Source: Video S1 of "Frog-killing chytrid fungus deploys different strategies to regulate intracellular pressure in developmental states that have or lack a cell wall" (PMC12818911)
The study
The authors use live imaging, changes in external osmolarity and inhibitors to ask how this fungus handles intracellular pressure in its walled stage (sporangium) and its wall-less stage (zoospore).

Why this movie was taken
It shows living sporangia, strain JEL423, grown 48 h in 1% tryptone, before and after a medium change. Left column, magenta: cell wall (calcofluor white). Middle column, cyan: membranes (FM4-64). Right column: merge. Rows: top, fresh medium alone; middle, medium with 300 mM sorbitol; bottom, medium with 500 mM sorbitol. Sorbitol is a non-metabolizable sugar that raises external osmolarity. The medium was replaced after about 1 min of imaging; labels in the frames name each treatment. Spinning-disc confocal cross-sections, one frame every 10 s for 8 min; printed clock in min:s. Scale bar 20 µm.

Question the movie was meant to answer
How do the cell wall and the membranes of sporangia look before and after the medium change, and does this differ between the three treatments?

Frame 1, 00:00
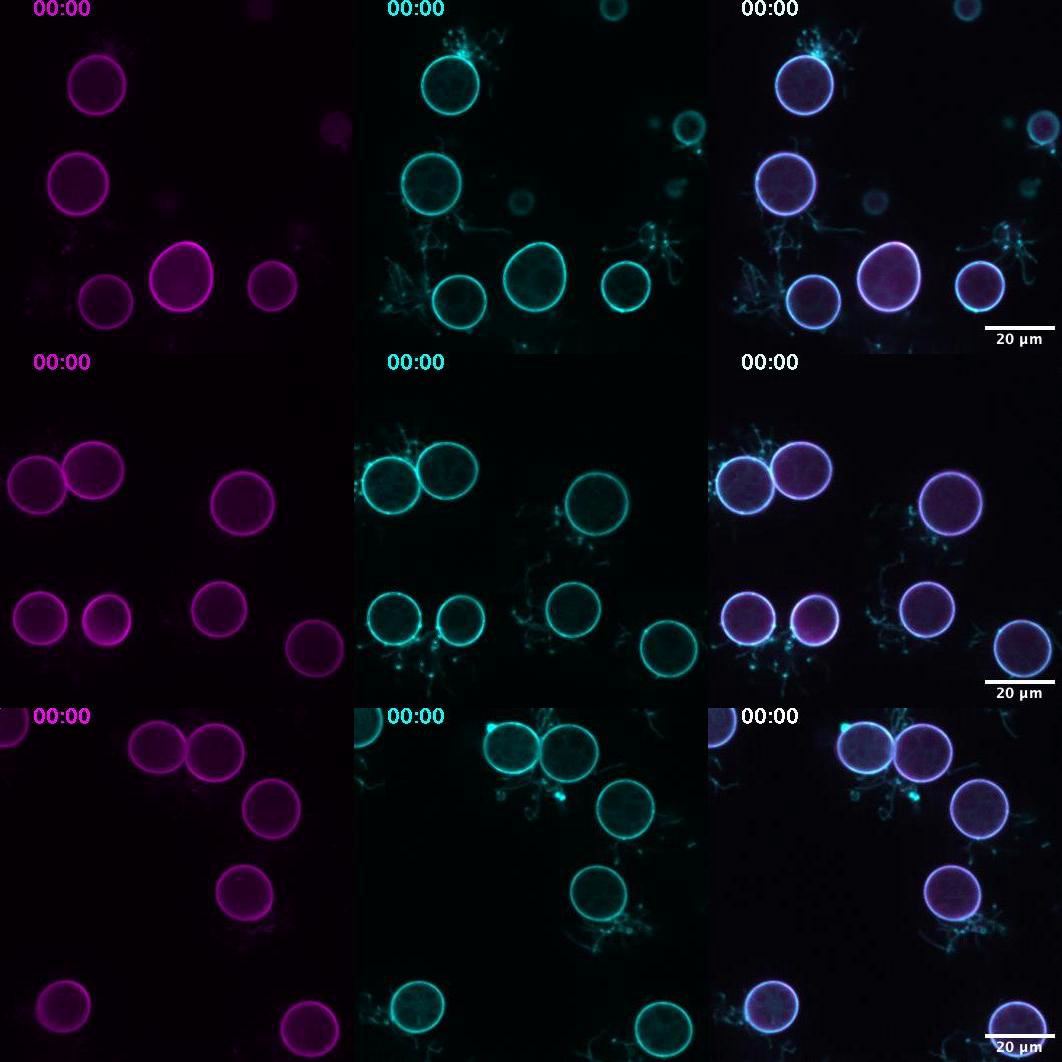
Each round body is a sporangium, the walled, growing stage of the chytrid, about 14-18 µm across. Its chitin-containing wall binds calcofluor white, while FM4-64 marks the plasma membrane just inside. Fine branching rhizoids, seen mainly with FM4-64, extend from many sporangia. In this life cycle, a sporangium enlarges and then divides its cytoplasm into wall-less swimming zoospores. The cells here show a single peripheral membrane and a dim interior with no honeycomb of internal membranes, so they have probably not yet cleaved.

In walled cells generally, solutes concentrated in the cytoplasm draw in water, and the stiff wall resists the swelling, so turgor presses the membrane outward. Sorbitol outside should reduce or reverse that water influx. If the wall is held stretched by turgor, it should shrink inward; if water loss goes further than the wall can follow, the membrane should peel away (plasmolysis). Fresh medium controls for the exchange itself.

Before any exchange, all three groups are in the same state: wall and membrane form smooth, overlapping rings with no resolvable gap, and most cells are nearly circular. This fits inflated, turgid cells, but a stiff wall could also hold this shape without pressure, so turgor is still an inference.

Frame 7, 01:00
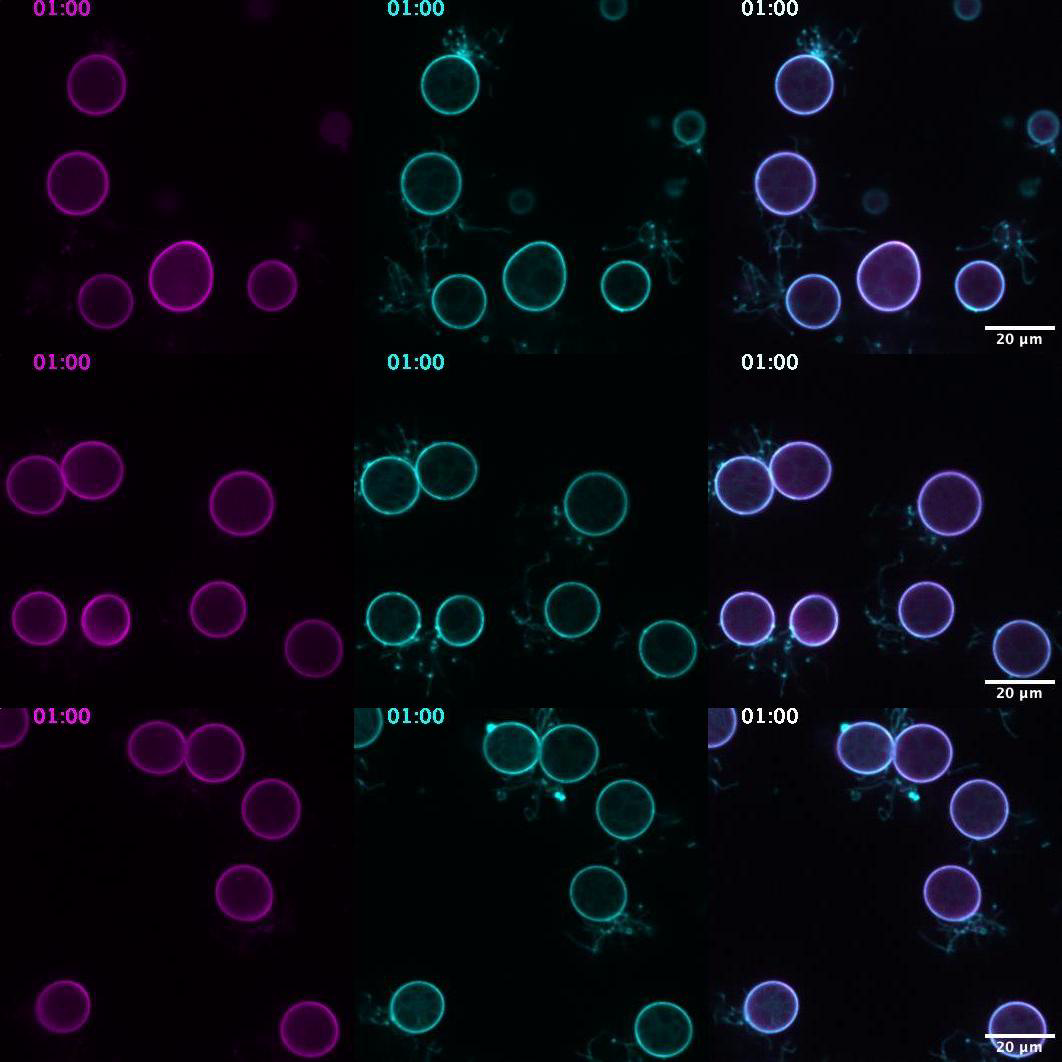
The sporangia hold a steady state through this first minute. In all three groups, wall and plasma membrane stay as overlapping rings of unchanged diameter, and the rhizoids keep their form. No treatment label has appeared, so this is still the baseline before the medium change.

Constant volume means there is no appreciable net water flow across the membrane. If the cells are turgid, the wall's resistance is balancing the osmotic pull of the cytoplasm, but an unpressurised cell at osmotic balance would look equally still, so turgor remains untested. Growth by wall expansion is evidently too slow to see in a minute. The FM4-64 signal also stays mainly at the cell edge, with no visible build-up inside and no sign of cleavage beginning. Dyes and illumination alone are not deforming these cells over this time, so a rapid change after the exchange could be judged against a stable starting point.

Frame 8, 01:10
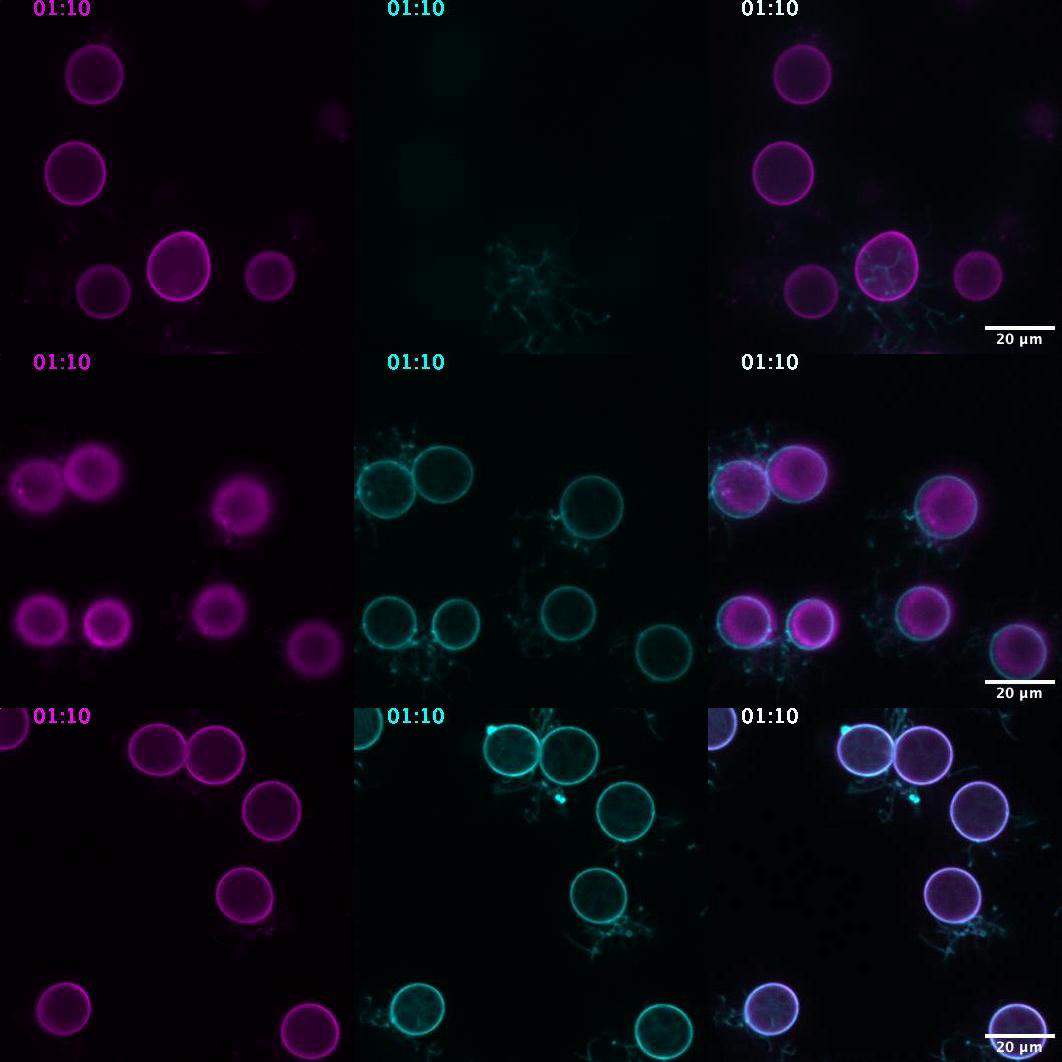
The sporangia show no resolvable osmotic response yet. In the fresh-medium group, the calcofluor-stained walls keep their size and shape, including the egg-shaped cell. In the 300 mM group, the FM4-64 membrane rings remain round and essentially unchanged in diameter, and the 500 mM group still has closely matched wall and membrane rings.

The apparent loss of membrane from the fresh-medium cells is not biological. Focus shifted between the two channels, probably as the medium was being handled, so FM4-64 now shows a different plane with rhizoids branching around and probably beneath the large sporangium. Their overlap with its wall ring in the merge is therefore not internal cleavage membrane. The 300 mM walls are similarly blurred, so their position relative to the membrane cannot be judged, and a membrane outside the wall would be a false reading. The weaker FM4-64 there could reflect focus or dye dilution. No treatment label has appeared, so sorbitol exposure cannot be timed from this frame.

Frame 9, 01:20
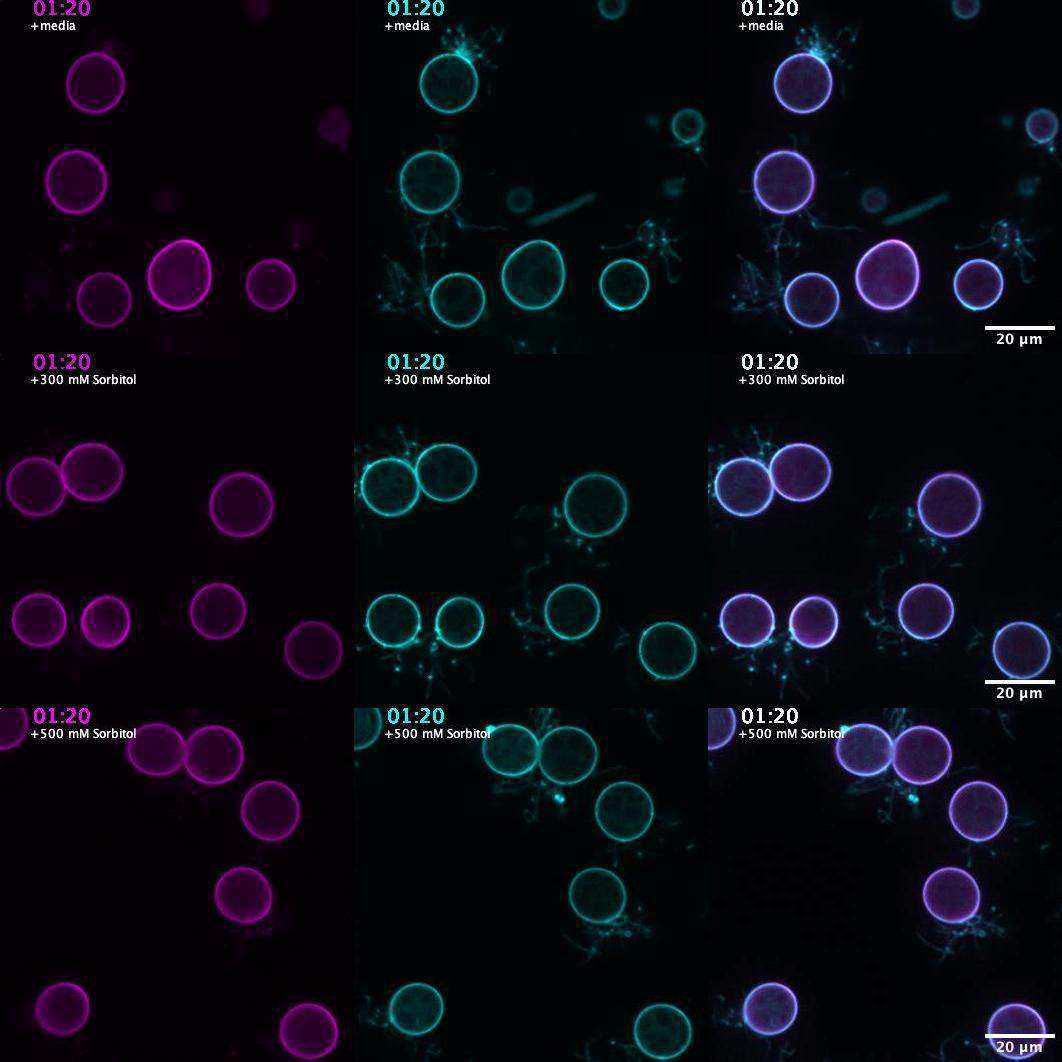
The treatment labels now appear, and the sporangia in all three groups are still at their baseline size, with the plasma membrane against the wall. Focus is back in both channels. The fresh-medium cells again show complete FM4-64 rings matching their walls, including the egg-shaped cell, which supports reading the earlier loss as a focus shift. The 300 mM walls are sharp again and coincide with the membrane, so no gap had opened there.

The 500 mM cells also keep closely matched rings. Any narrowing or flattening is within frame-to-frame variation, and their slightly weaker FM4-64 probably reflects focus or dye dilution.

The label gives the time of exchange, not when full-strength sorbitol reaches each cell. Mixing may be incomplete, or water may only have begun to leave. This frame therefore does not show that the sporangia resist sorbitol, but it rules out immediate plasmolysis at this resolution. Fresh medium has not visibly deformed its cells either.

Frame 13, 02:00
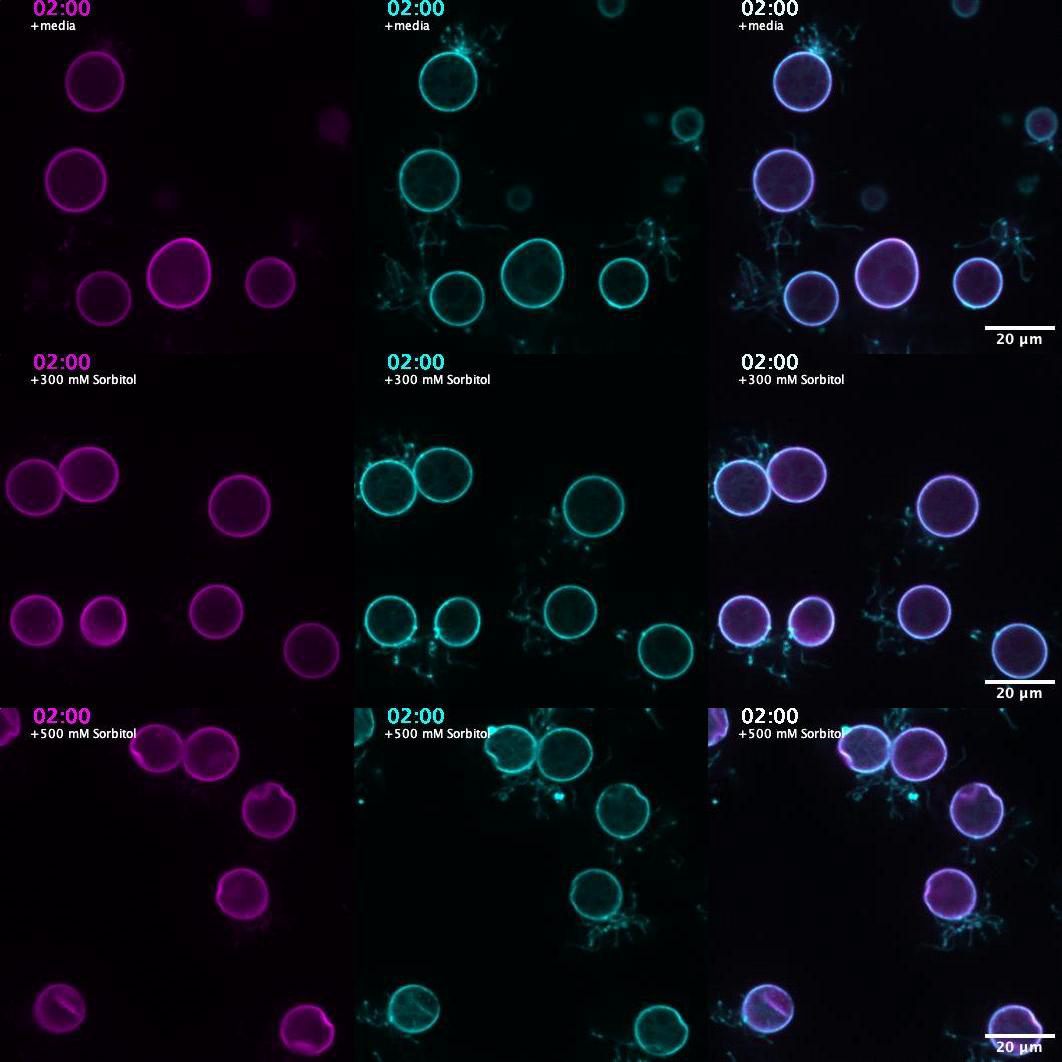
The 500 mM sporangia have lost enough water that their walls buckle inward. They first shrink while staying rounded; one cell dents by 01:50, and by 02:00 most are indented. Gradual water loss followed by sudden collapse fits a stretched elastic shell that relaxes, then buckles once it is pulled inward beyond its resting size. Calcofluor and FM4-64 follow the same dents, so the membrane carries the wall with it, with no resolvable plasmolysis. This is cytorrhysis, an outcome my opening note omitted. The oblique calcofluor line across one cell is probably a deep wall fold cut by the optical section, not a septum, since it appeared within seconds.

The 300 mM sporangia shrink slightly, by roughly 5% in diameter, but keep smooth, matched rings: the wall probably loses stretch without going into compression. Fresh-medium cells hold their size, so the exchange itself is not the cause. This strengthens the case for baseline turgor, though it does not give the pressure.

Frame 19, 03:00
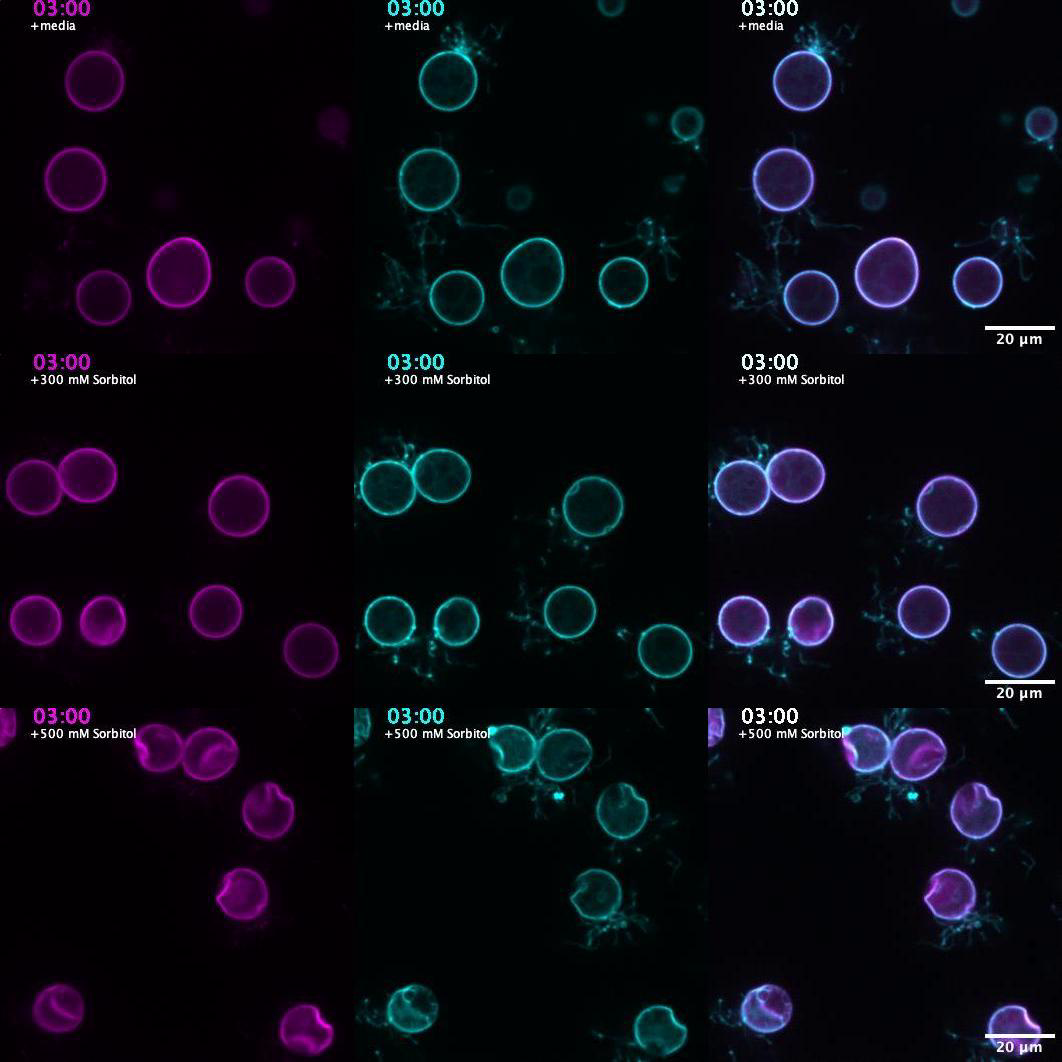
The 500 mM sporangia continue to collapse, mostly in the first 30-40 s, then nearly stop as they probably approach a new osmotic balance. Dents deepen into sharp folds, and the paired cell that was still rounded acquires a calcofluor-stained fold by 02:10. FM4-64 broadly follows the infolded walls, but in the cell crossed by an oblique fold it also draws a small loop, about 3 µm across, beside the fold from about 02:30 without a matching calcofluor ring. This could be local separation or surplus membrane turning inward.

At 300 mM, the sporangia keep shrinking, to about 5-9% below their starting diameter. From about 02:40 one sporangium has small inward pockets of FM4-64 membrane at two places on its edge, while its calcofluor wall stays round. This is probably local plasmolysis, although folding of surplus membrane could look similar. A smaller neighbour responds differently: wall and membrane flatten together at two places, so its wall begins to yield gently. Turgor in both cells is probably near zero, and the weakest link seems to differ: the membrane's hold on the wall in one, the wall's stiffness in the other. The other cells keep round, matched rings, and fresh-medium cells are unchanged.

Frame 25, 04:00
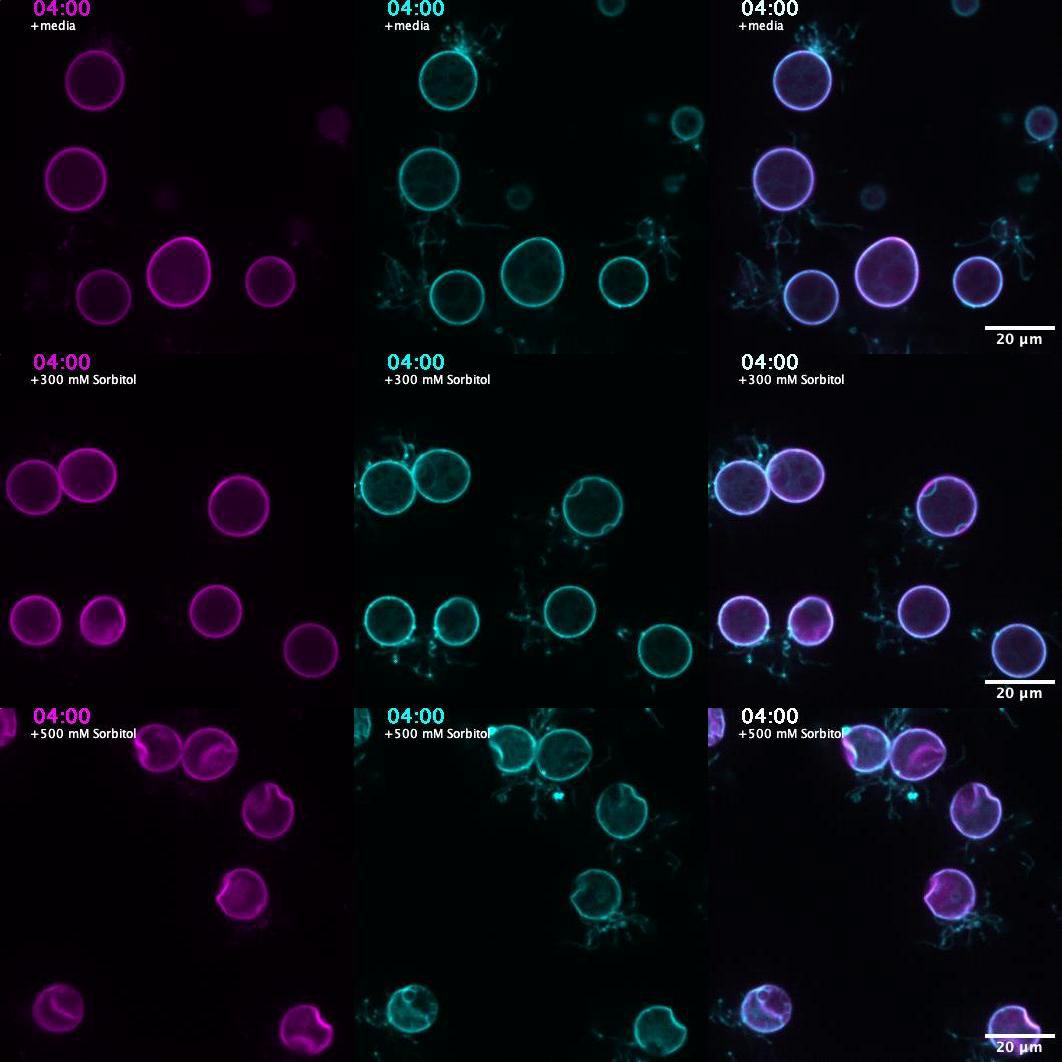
In the 300 mM group, the plasma membrane of one sporangium keeps pulling away from its wall. The two FM4-64 pockets deepen gradually into smooth, inward-curving arcs, the larger reaching about 2 µm, while the calcofluor wall outside them stays round and nearly constant in size. This strengthens the case for local plasmolysis over brief wrinkling: the protoplast gives way inward while the wall holds. In plants, separation in several concave pockets is a recognised form of plasmolysis [PMC4844282]. Sorbitol medium has probably passed through the porous wall to fill the gaps, and uneven attachment may decide where they open.

A touching neighbour changes inside. Its FM4-64 interior brightens, dark rounded compartments stand out, and a curved membrane appears near the contact with its partner, without any change in calcofluor. These may be vacuoles made more distinct by a concentrating cytoplasm, internalised membrane, or a pocket of detached plasma membrane seen within the section. Fresh-medium cells show no such brightening, so it is not simply dye entering with time.

The 500 mM sporangia hold their collapsed shapes with no visible re-inflation, consistent with a near osmotic balance. In one, the FM4-64 loop beside the fold persists, so it is not a passing wrinkle. Fresh-medium cells remain unchanged.

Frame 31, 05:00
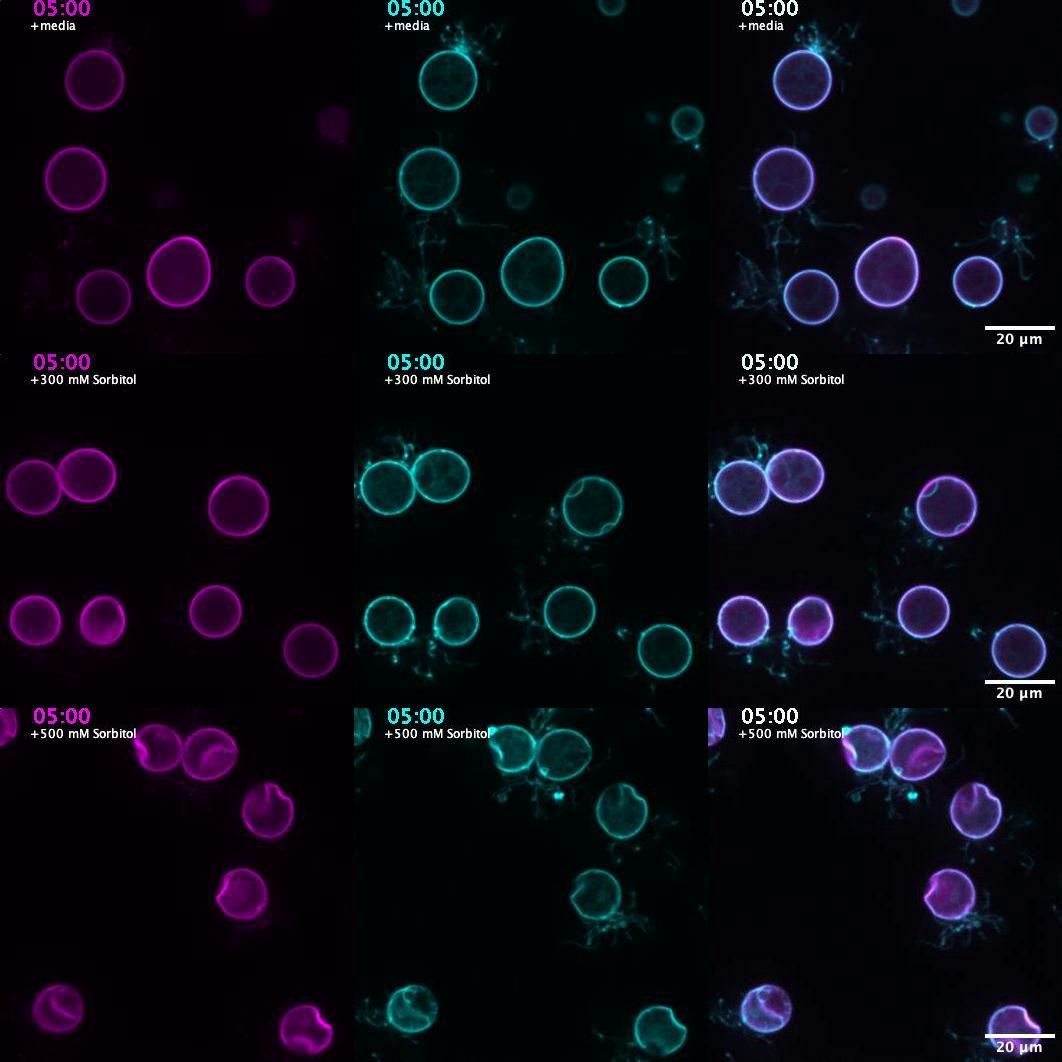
The osmotically stressed sporangia keep nearly steady volumes in this minute, but one collapsed 500 mM cell begins to remodel its surface. On the edge of the right-hand cell of the touching pair, beside its partner, a bright FM4-64 spot on the plasma membrane thickens by 05:00 into a small inward bump. No calcofluor feature matches it, so this is a membrane change without a new dent in the wall. Shrinkage leaves more plasma membrane than the smaller protoplast needs, and some of it may be gathering inward here.

At 300 mM, the two inward arcs in the plasmolysed cell persist at the same sites with little further deepening, while its calcofluor wall still spans both gaps as a smooth ring. Water loss has therefore probably nearly stopped, with the rest of the membrane still held against the wall. Its touching neighbours show no new gap at their edge, though one keeps the curved internal membrane and dark compartments.

At 500 mM, the walls keep the same folds. Without renewed turgor to push them out, the buckled shells probably stay locked in by the osmotic imbalance that collapsed them. Fresh-medium sporangia stay round and unchanged.

